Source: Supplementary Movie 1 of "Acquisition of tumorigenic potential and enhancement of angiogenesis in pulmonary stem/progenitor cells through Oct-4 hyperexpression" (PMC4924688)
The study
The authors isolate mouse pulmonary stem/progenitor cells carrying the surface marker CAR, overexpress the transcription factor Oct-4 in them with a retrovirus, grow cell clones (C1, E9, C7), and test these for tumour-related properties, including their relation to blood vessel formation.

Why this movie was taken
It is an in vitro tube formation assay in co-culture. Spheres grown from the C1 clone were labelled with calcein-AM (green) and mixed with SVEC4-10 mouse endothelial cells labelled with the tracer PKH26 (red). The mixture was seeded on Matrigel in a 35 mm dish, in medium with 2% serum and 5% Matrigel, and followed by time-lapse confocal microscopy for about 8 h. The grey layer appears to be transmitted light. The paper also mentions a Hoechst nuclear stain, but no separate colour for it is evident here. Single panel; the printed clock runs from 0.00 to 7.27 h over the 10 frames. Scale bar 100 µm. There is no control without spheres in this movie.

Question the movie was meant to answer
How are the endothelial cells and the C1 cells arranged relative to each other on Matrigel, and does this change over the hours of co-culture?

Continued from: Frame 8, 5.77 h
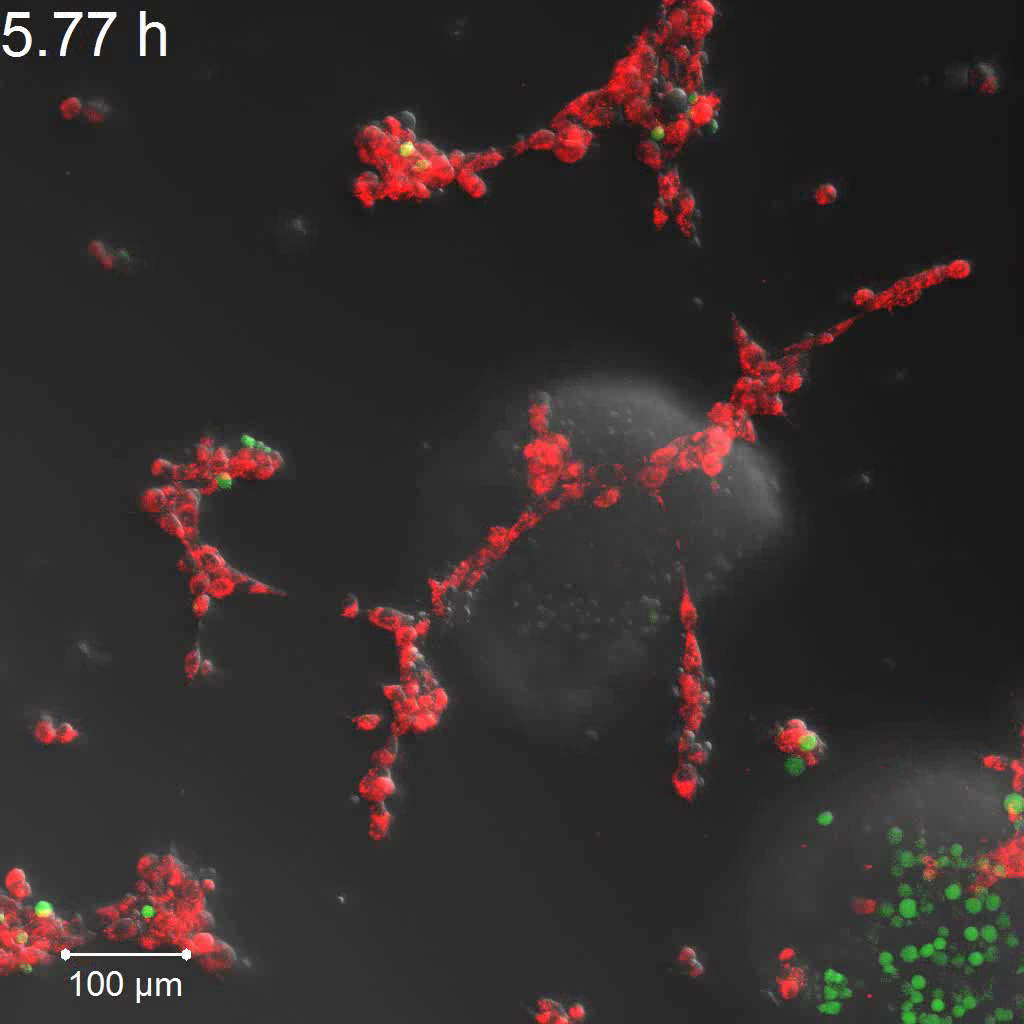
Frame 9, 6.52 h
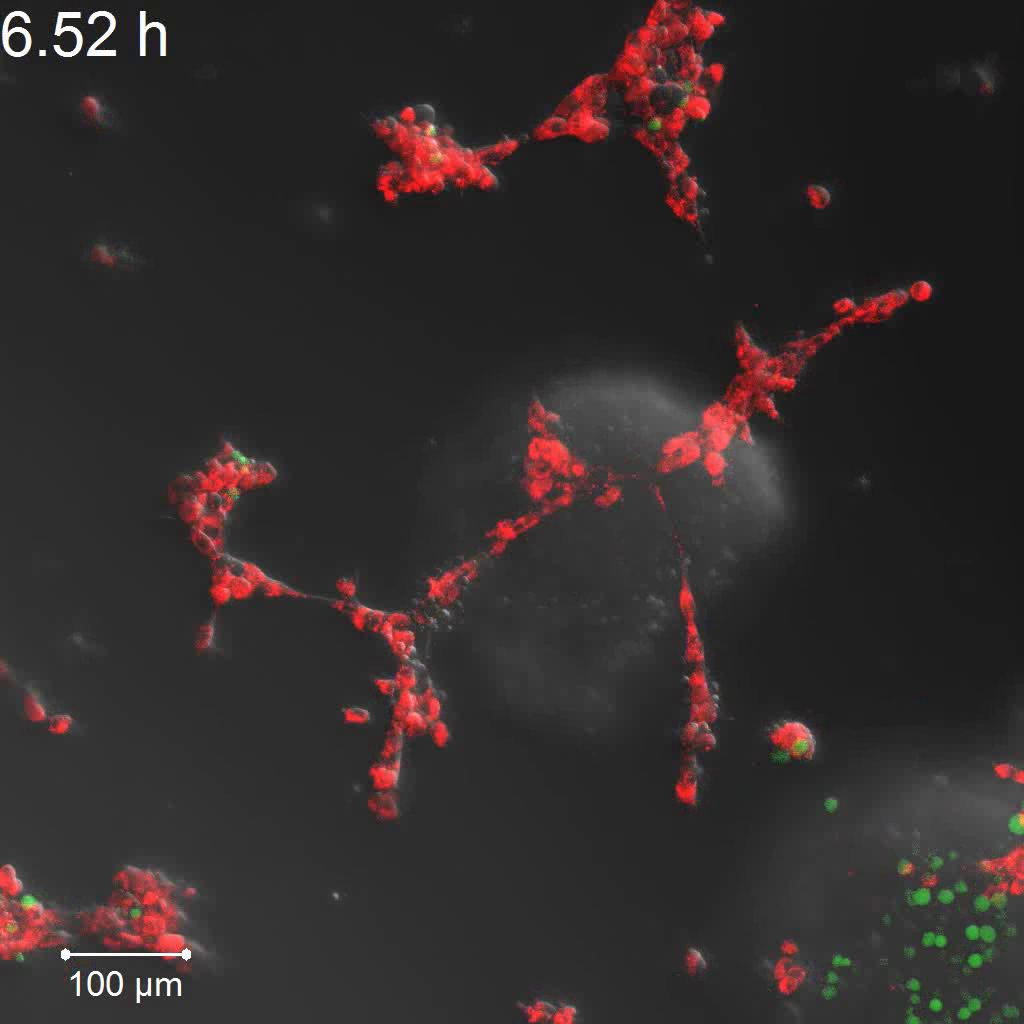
The endothelial cells have closed the gap left of the central sphere, and their shared tension is probably now remodelling the whole network. The tip cell and the cell facing it have met, leaving a thin, taut process between them; the left group has shifted about 20-25 µm toward this join, and its trailing cell has risen with it, as expected if actomyosin pulls on a load-bearing contact.

Elsewhere cords thin as their cells gather into clumps. On the sphere, the right-flank cells have bunched together, leaving only a beaded thread to the left arm, which is itself patchier. The upper-left bridge is nearly down to a filament while cells gather at both ends. At far right the outer tip has come in another 35-40 µm.

The fine strand to the cord below the sphere is visible again, favouring weak label over breakage. C1 cells remain round passengers. In the lower-right sphere, which has dimmed steadily since the start, calcein has now dropped by half in one interval, so the loss is not confined to the central sphere; bleaching, leakage or focus could contribute.

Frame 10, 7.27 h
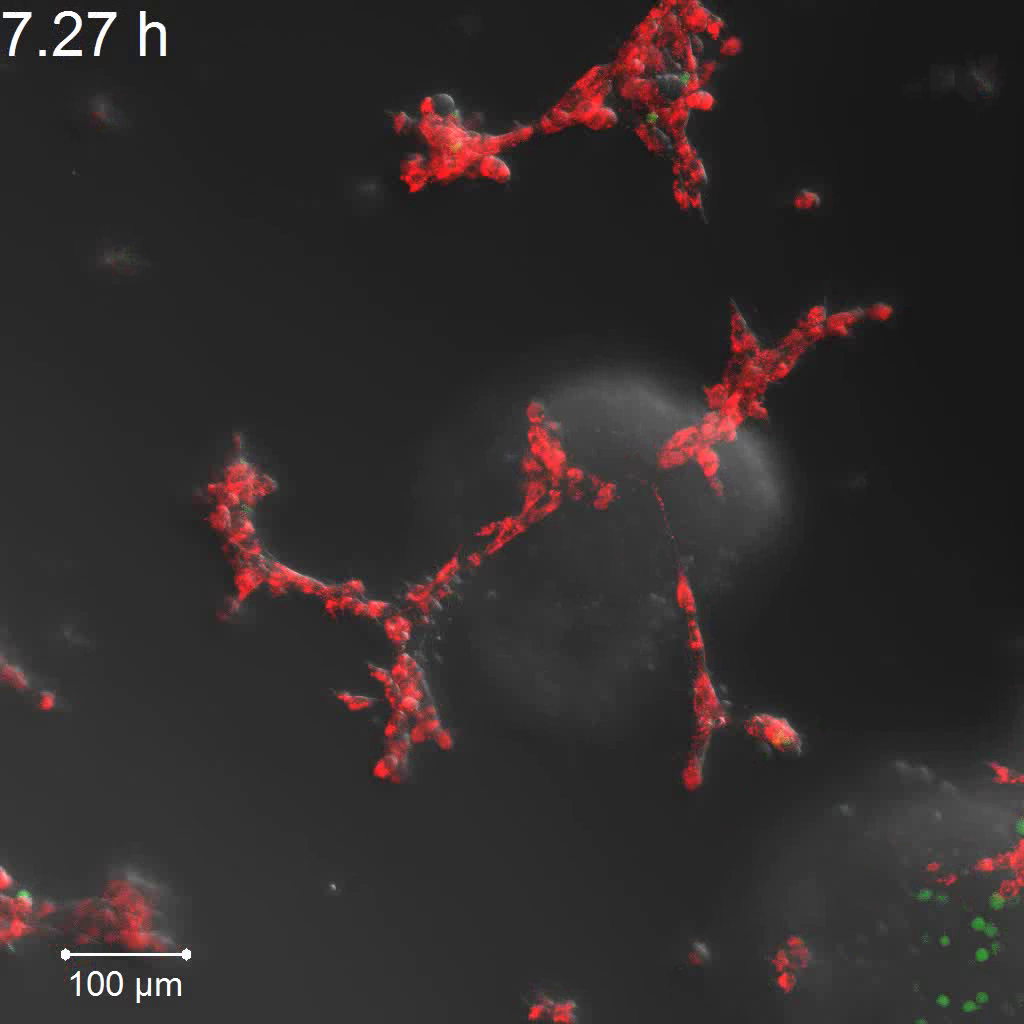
The endothelial cells are still contracting as one tissue, and this interval shows which links carry load. The taut process left of the central sphere held: it is now a cord several cells thick, the left group has come about 25-30 µm closer, and its trailing cell has been drawn in. The upper-left bridge has held too: it has shortened, and the labelled cells at its two ends have almost closed over the thin neck between them. At far right the outer tip has come in another 35 µm.

The beaded thread across the sphere has instead lost its middle, so that link has probably parted, although a focus change could hide a thin strand; loose cells elsewhere have blurred.

New contact-seeking continues: the mixed clump beside the lower cord has elongated toward it while the cord has put out a small spike in return, narrowing the gap from about 45 to 15 µm.

Calcein has faded further everywhere. Where still visible, C1 cells are round, so endothelial cells built this network over and between spheres; without a sphere-free control, C1 influence remains untested.

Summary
SVEC4-10 endothelial cells on Matrigel protrude, adhere on contact and contract, turning scattered clusters into a cord network. Assembly had already begun at 0.00 h, with chains in the gel and on the central C1 sphere. Up to about 2.25 h many gaps were bridged, forming the long upper cord and a strand over and down the sphere's right flank. Inward movement ran throughout: the far edge of the upper-left cluster advanced at roughly 20-30 µm/h in every interval, about 175 µm in all, while cells inside it travelled about 105 µm as it compacted. From about 3.5 h new joins became rarer, so shortening and thickening dominated. Joins still formed at far right by 5.02 h and left of the sphere by 6.52 h, the latter thickening into a multicellular cord by 7.27 h. The strand across the sphere apparently parted by 7.27 h. Some unattached cells and an unlabelled speck also moved toward nearby clusters, which suggests the gel was drawn in, as reported for endothelial networks on Matrigel [PMC6327038]. The result was fewer, compact branches with no closed mesh in view. Neither lumens nor flow can be judged here.

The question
The movie answers this partly. Endothelial cells lay over the spheres and in the surrounding gel at 0.00 h; by 0.75 h a strand on the central sphere was continuous with the cord outside, and by 4.27 h it crossed the sphere into the gel. At 7.27 h that strand was interrupted, but cords still rested on the sphere and reached into the gel on both sides. The central and lower-right spheres stayed in place; the third, at the upper edge, slipped out of view by 4.27 h. Calcein-positive single C1 cells stayed round within or beside cords and formed no cord segments; one loose C1 cell moved about 100 µm and reached the upper-right cluster by 5.77 h. So the arrangement changed mainly through endothelial contraction, which probably gathered C1 cells as passengers. Attraction to C1 cells is unproven, because cords also grew away from spheres and no sphere-free control exists. Fading calcein makes late C1 positions uncertain. A 3D rendering from the same study shows stretched cells with the signal used here for calcein lying along closed endothelial cords; if these are C1 cells, the round shape seen here may not be their final state.

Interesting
1. The central sphere lost about 95% of its visible calcein by 4.27 h, while the lower-right one kept about 40%, though it too dimmed in every interval and was nearly dark by 7.27 h. A field-wide fade, as from bleaching or leakage, with a faster local loss from cell death, dye efflux or focus would fit. The difference is clear, its cause is not. Z-stacks with a death dye, a stable C1 reporter and an efflux blocker would separate these.

2. Round cells with little or no label travel within endothelial clusters, including one on the upper-left cluster from 0.00 to 7.27 h. They could be C1 cells without calcein or poorly labelled endothelial cells, so C1 participation may be undercounted. I am confident they are present, not of their identity. Genetic reporters in both populations would tell.

3. Free cells and a speck moved toward cords before touching them, and links over gel held while the strand over the sphere parted. The gel may transmit endothelial pull and gather C1 cells, and the sphere may offer weaker anchorage. This is speculative, since cells may also crawl. Beads in the gel, myosin inhibition and laser cutting, with inert beads replacing spheres, would test it.

